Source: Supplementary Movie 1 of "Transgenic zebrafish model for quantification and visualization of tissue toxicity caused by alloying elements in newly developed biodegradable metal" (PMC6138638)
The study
The authors expose zebrafish embryos, from 6 hours post fertilization (hpf), to metal ions used as alloying elements in biodegradable implants (Mg, Zn, Ca, Y, Al), and examine organs in transgenic lines with fluorescent tissues. Hearts are also assessed by counting beats over 15 s.

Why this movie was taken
It is the control for the yttrium chloride (YCl3) experiment, to be compared with a movie of a treated embryo of the same age. The fish is Tg(cmlc2:EGFP), in which the cardiac myosin light chain 2 promoter drives EGFP, so green marks cardiac tissue. Age 72 hpf; control group, so presumably no YCl3 was added. Single panel, fluorescence microscopy, 78 frames of 320 by 240 pixels. No clock or scale bar is visible in the first and last frames; the frame interval, magnification and embryo orientation are not stated.

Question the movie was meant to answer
How does the heart look and move in a control embryo at 72 hpf, and how regular and fast is any beating?

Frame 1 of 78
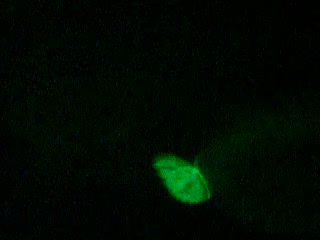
The heart of a three-day zebrafish embryo is a two-chambered pump. In other work at this age, blood enters the sinus venosus, and pacemaker cells there start a wave of excitation that crosses the atrium, slows at the atrioventricular canal and then sweeps the ventricle. Each wave raises calcium in the cardiomyocytes, myosin pulls on actin, and the chambers squeeze in turn, atrium first. The cmlc2 promoter is active in cardiomyocytes of both chambers, so EGFP here reports the muscle wall, while blood, endocardium and pericardium stay dark. As the control for YCl3, this heart sets the baseline for shape, contraction and rhythm.

The myocardium is present as one compact, continuous, strongly EGFP-positive organ, so cardiac muscle has differentiated and assembled. A faint crease sets a narrow end apart from a broader, rounded body, probably a boundary between chambers or a fold of the looped heart; with orientation unstated, I cannot say which chamber is which. The dimmer patch within the broad part may be blood-filled lumen under thinner muscle, and the sharp line along one side may be wall seen edge-on. The weak haze beyond is probably yolk autofluorescence or scattered light. One frame cannot show whether the muscle is contracting or relaxing.

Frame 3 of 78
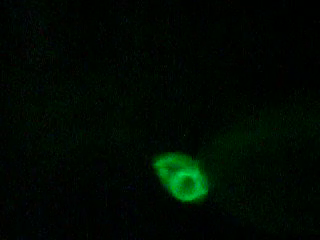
The heart is beating: the muscle wall rearranges within two frame intervals, mostly in the second, far too fast for growth and as expected of cardiomyocytes shortening or relaxing together. The broad part now shows a thick, strongly EGFP-positive ring around a dark centre, which supports the earlier reading of the dim patch as blood-filled lumen, seen roughly end-on.

This chamber is probably contracting. As its muscle cells shorten, the wall thickens and packs more EGFP into each line of sight, and the thin edge of wall seen earlier is lost as the yolk-side outline draws in. Meanwhile the crease toward the narrow end widens into a dim space, and the outer wall over that space bulges outward by about 7% of the heart's length, so a neighbouring chamber is probably filling as this one empties. The thick ring could suggest a ventricle, but the chamber lies against the probable yolk, where an atrium would also fit. A clearer lumen could also mean filling, or the heart swinging through focus, so the phase stays open until a full cycle is seen.

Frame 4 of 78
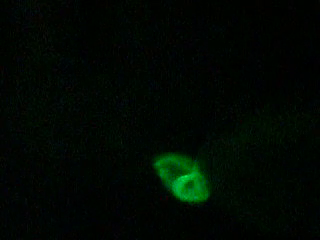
The ring-shaped chamber is still contracting. Its lumen shrinks to roughly 70% of its former width, about half the area, and becomes angular, while the EGFP-positive muscle around it fills more of the chamber. Shortening cardiomyocytes thicken as they pull inward, so the wall encroaches on the cavity and should push blood out.

The neighbouring chamber does the opposite: its dim space opens wide, bounded by a thinner, weaker EGFP wall, as expected of relaxed muscle stretched around incoming blood. Heart and yolk haze dim together at this frame, probably a camera or recording step, so only relative EGFP differences can be read here. The border between the two chambers has sharpened and shifted toward the contracting one, while the outer outline barely changes. Such opposite changes support alternating chambers and are hard to explain by focus drift alone, though tilting of the heart may add to them.

The order does not yet identify the chambers: an atrium could be filling a ventricle, or a ventricle ejecting while the atrium refills. The thick ring would suit the second, the position against the probable yolk the first.

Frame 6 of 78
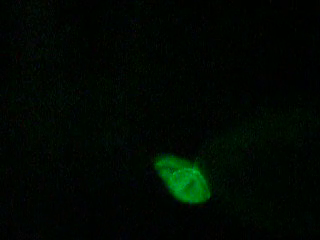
The chamber that had contracted is now relaxing and refilling. Its boundary bulges back toward its neighbour in both frame intervals, and its muscle changes from a thick, intense ring to a broader, dimmer sheet edged by a thin EGFP line. That fits cardiomyocytes lengthening, probably as calcium is pumped back into stores and cross-bridges release, so the stretched wall holds less EGFP per line of sight. The lumen loses its sharp dark outline, becoming a wider, fainter slit, probably because thinner wall now lies over it.

The neighbouring chamber's dim space meanwhile narrows to a sliver, and its own outer wall moves inward by about 5% of the heart's length. The reciprocal exchange has therefore reversed, strengthening the case for alternating chambers over focus drift. Because its outer wall retreats, the neighbour is probably contracting rather than merely being covered by the swelling chamber, though covering may add to the effect.

The heart approaches its first-frame state, with the thin side edge restored, but the neighbour's space is not yet closed, so a full beat takes more than five frame intervals. Chamber identity stays open.

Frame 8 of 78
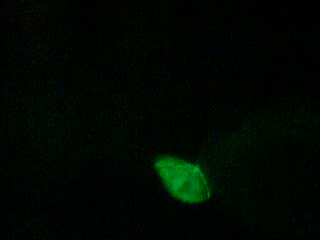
The large chamber is still filling, more gently than before. Its boundary creeps further toward the narrow end in both intervals, and the neighbour's dim space closes to a faint crease. The muscle spreads into a broad sheet, the central lumen stays a wide, soft-edged shadow, and the thin EGFP line along the side stands out more, as expected of stretched wall seen edge-on.

Relaxed cardiomyocytes are probably being lengthened passively by incoming blood. If this chamber is an atrium, it is filling from the veins while a neighbouring ventricle finishes emptying; if it is a ventricle, an atrium is emptying into it. No flow is visible, so the movement alone does not decide.

The heart is now close to its first-frame shape, which suggests a beat of about seven frame intervals. Filling has now lasted around four intervals, against roughly one to two for contraction, so relaxation seems to be the longer phase, although sampling this coarse leaves that uncertain.

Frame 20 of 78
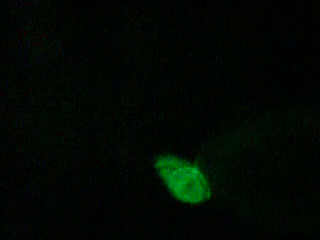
The heart keeps beating at an even pace: by frame 20 the large chamber has squeezed fully and is partly refilled, in nearly the state of frame 13. That supports a beat of about seven frame intervals, though with so few beats it cannot test regularity closely.

Contraction is abrupt and appears to start at the yolk side. At frames 9 and 16 the lower yolk-side edge of the large chamber draws in while the chamber is still broad; one interval later, at 10 and 17, the whole sheet has collapsed into a tight, intense ring around a small lumen, as expected when excitation sweeps quickly through the cardiomyocytes. The squeeze thus takes one to two intervals. Relaxation starts by frame 18, and the wall then expands more gradually, as calcium is probably cleared and blood returns.

The neighbour's outer wall already bulges outward at 9 and 16, and it gapes widest at the squeeze, so it is filling, not contracting, when the large chamber starts to shorten. In other work contraction begins at the venous pole, passes through the atrium and then the ventricle [PMC3473062]. A squeeze spreading from the yolk end into a neighbour that fills would fit a large chamber that is the atrium, although overlap makes this tentative. After the field-wide dimming at frame 4, the myocardium's overall size and EGFP level show no lasting change.

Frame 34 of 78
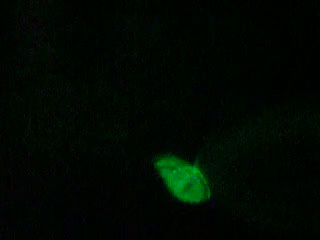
The heart holds a steady rhythm, and its muscle shows no lasting change in shape or EGFP level. At frames 20, 27 and 34 the large chamber is at almost the same stage of refilling, so the pacemaker is probably firing evenly. Each time, though, the chamber is slightly fuller and its neighbour's space narrower, so the beat is probably a little under seven intervals. Tightest squeezes at frames 4, 17 and 31 agree, with one further beat between each pair (near 11 and 24), giving about 6.75 intervals. Without the frame interval this is not yet a rate.

The latest contraction spans two intervals: the stretched wall of frame 29 gathers into a ring at frame 30 and a tighter, more intense one at frame 31, as cardiomyocytes keep shortening. Refilling takes the remaining four to five, fast at first and then slowing. The neighbour again opens as the ring tightens, but chamber identity stays unproven.

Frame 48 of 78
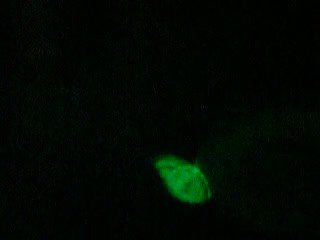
The heart keeps its rhythm, and the myocardium shows no lasting change in size, shape or EGFP level. The large chamber is at nearly the same stage of refilling at frames 34, 41 and 48, and its tightest squeeze now falls at frame 45. With those at 4, 17 and 31, each two beats apart, a beat lasts about 6.8 intervals. The creeping phase has almost stopped, so the pacemaker is probably firing evenly, within this coarse sampling.

The latest beat repeats the order of contraction. At frame 43 the outline draws in beside the yolk haze and the thin side line fades, while the large chamber is still broad; only then does it collapse into a ring, tightening by frame 45. The neighbour's outer wall already edges outward at 43, so the neighbour is not the part that contracts first. The early change is more likely the yolk end of the large chamber starting its own squeeze, as expected of an atrium excited from its venous pole.

Weaker EGFP muscle flanks the ring on both sides from frame 44, just when the neighbour opens. It is probably the filling neighbour, lying partly behind the ring, so the chambers overlap in this view.

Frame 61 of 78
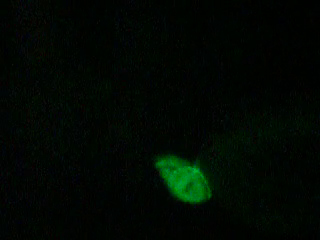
The heart continues its steady rhythm, and the myocardium still shows no lasting change in size, shape or EGFP level. Frame 61 catches the large chamber partly refilled, much like frame 48. Its newest tightest squeeze, at frame 58, extends the series 4, 17, 31, 45, giving about 6.75 intervals per beat. The pacemaker therefore probably remains even, within one-frame precision.

In the latest beat the stretched wall of frame 56 thickens around its lumen at 57, as the outline draws in beside the yolk haze, and shortens into a compact ring at 58. At 57 the neighbour's outer wall has already bulged outward by about 5% of the heart's length, so blood is probably entering it while the large chamber's yolk end shortens. By 58 weaker EGFP muscle again flanks the ring on the yolk side, probably the same neighbour swelling behind it. The sharp side line returns only as the large chamber refills, so that line is probably this chamber's own stretched wall.

Chamber identity is not proven, but a place beside the probable yolk, and a squeeze that starts there and fills the neighbour, suit an atrium better than the thick ring suits a ventricle.

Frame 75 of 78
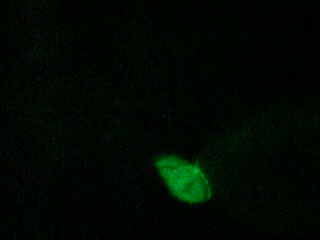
The heart keeps its rhythm, with no lasting change in the size, shape or EGFP level of its muscle. The large chamber is at nearly the same stage of refilling in frames 61, 68 and 75, and its tightest squeeze now comes at frame 72. The series 4, 17, 31, 45, 58, 72, taken at every second beat, gives about 6.8 intervals per beat, with no drift or pause larger than one frame. That suggests steady pacemaker firing, but gives no rate without the frame interval.

The early event of frame 43 recurs more faintly. At frame 70, two intervals before the tightest squeeze, the yolk-side outline draws in slightly and its thin line fades while the large chamber is still broad, and the neighbour's outer wall begins to edge outward. By 71 the ring has formed and the neighbour has opened; by 72 weaker EGFP muscle stands beside the ring on the yolk side. These opposite motions fit an atrial ring, squeezing from its venous end, that empties into a ventricle toward the narrow end and partly behind it. Overlap keeps this identification probable rather than certain.

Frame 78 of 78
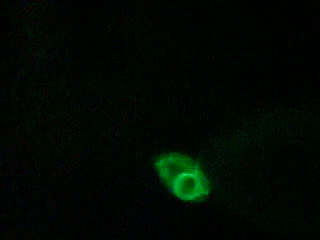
The heart completes its filling and starts one more contraction as the movie ends. Through frame 76 the stretched wall of the large chamber still creeps toward the narrow end. At 77 the yolk-side outline draws in and its thin line fades while the chamber stays broad; by 78 the muscle has collapsed into an intense ring, as expected of cardiomyocytes shortening almost together. The neighbour's dim space gapes open and its outer wall bulges outward, repeating the reciprocal exchange.

The lumen is still wide, so this squeeze is probably unfinished. From the squeeze at 72, a beat of 6.8 intervals predicts the tightest point near 79, just past the end, so the rhythm still looks even. The early yolk-side change is again the start of a squeeze that fills the neighbour, which fits an atrium contracting from its venous end.

The control baseline is thus a compact, vigorously contracting heart with eleven evenly spaced cycles and a twelfth beginning, no visible pause and stable EGFP after the field-wide step at frame 4. Absolute rate remains unresolved, and the large chamber is probably, not certainly, the atrium.

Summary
The heart of this 72 hpf control embryo works as a muscular pump with two adjoining, partly overlapping compartments. EGFP from the cmlc2 promoter marks the cardiomyocytes; blood and calcium are not seen. In each beat the large chamber beside the yolk begins to draw in at its yolk end (frames 9, 16, 43), then its wall collapses over one to two intervals into a thick, intense ring around a small lumen, as at frames 3–4, 30–31 and 78. It then relaxes over about five intervals, its edge advancing across the neighbour's dim space. The neighbour opens abruptly at each squeeze, its own outer wall bulging out by about 7% of the heart's length, and then draws back as the large chamber refills, so blood is probably exchanged between them.

Squeeze onsets fall near frames 3, 10, 17, 24, 30, 37, 44, 51, 57, 64, 71 and 78: eleven full cycles and a twelfth beginning, with none omitted. Heart and background dim together by about 15% or more at frame 4, probably a recording step since the paper's other movies show it at the same frame; after that, EGFP and resting shape show no lasting change. Real times are unknown.

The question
The movie answers this partly. It shows clearly how the control heart looks and moves: compact, strongly EGFP-positive muscle with no visible gap, squeezing hard (frames 4, 31, 78) and refilling (frames 6, 20, 61). Rhythm is also clear: eleven gaps of six or seven intervals, averaging 6.8, which is what an even rhythm would give at this sampling. Variation smaller than one frame would be missed.

Absolute rate is not answered, because the frame interval is unknown. If this heart beat at the 120–180 per minute quoted for zebrafish [PMC8533103], one interval would be about 50–75 ms, but that is only an illustration. The yttrium-treated embryo in the companion movie beats about every 8.3 frames and the aluminium control about every 7.4. If frame intervals are equal, the treated heart is slower, but with one embryo each, and controls that differ, this is no proof of a yttrium effect. Blood flow remains open.

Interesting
The large ringed chamber is probably the atrium and the neighbour toward the narrow end the ventricle. Its squeeze starts at the yolk end while the neighbour's outer wall is already bulging, which fits contraction starting at the venous pole and passing through the atrium before the ventricle [PMC3473062]. In lateral views of younger embryos the atrium also lies behind the ventricle [PMC5962599]. The thick ring might suggest a ventricle, but an end-on contracted atrium could look the same. An atrial myosin reporter with calcium imaging would settle it.

The heart's outline encloses nearly the same area throughout, varying by about 8% and largest when the ring is tightest. The chambers may trade volume within a nearly fixed envelope, letting one chamber's squeeze help the other fill. I am fairly sure of the motion, since the neighbour's outer wall moves too, but less sure of the mechanism. Fast light-sheet volumes with labelled red cells would test it.

A brighter EGFP spot stays on the yolk-side edge where the chambers meet (frames 6, 20, 61) while the wall moves. It could be thickened or folded muscle at a canal or tethered pole. The spot is fairly clear; the interpretation is a guess. Confocal sections with an endocardial or valve marker would test it.

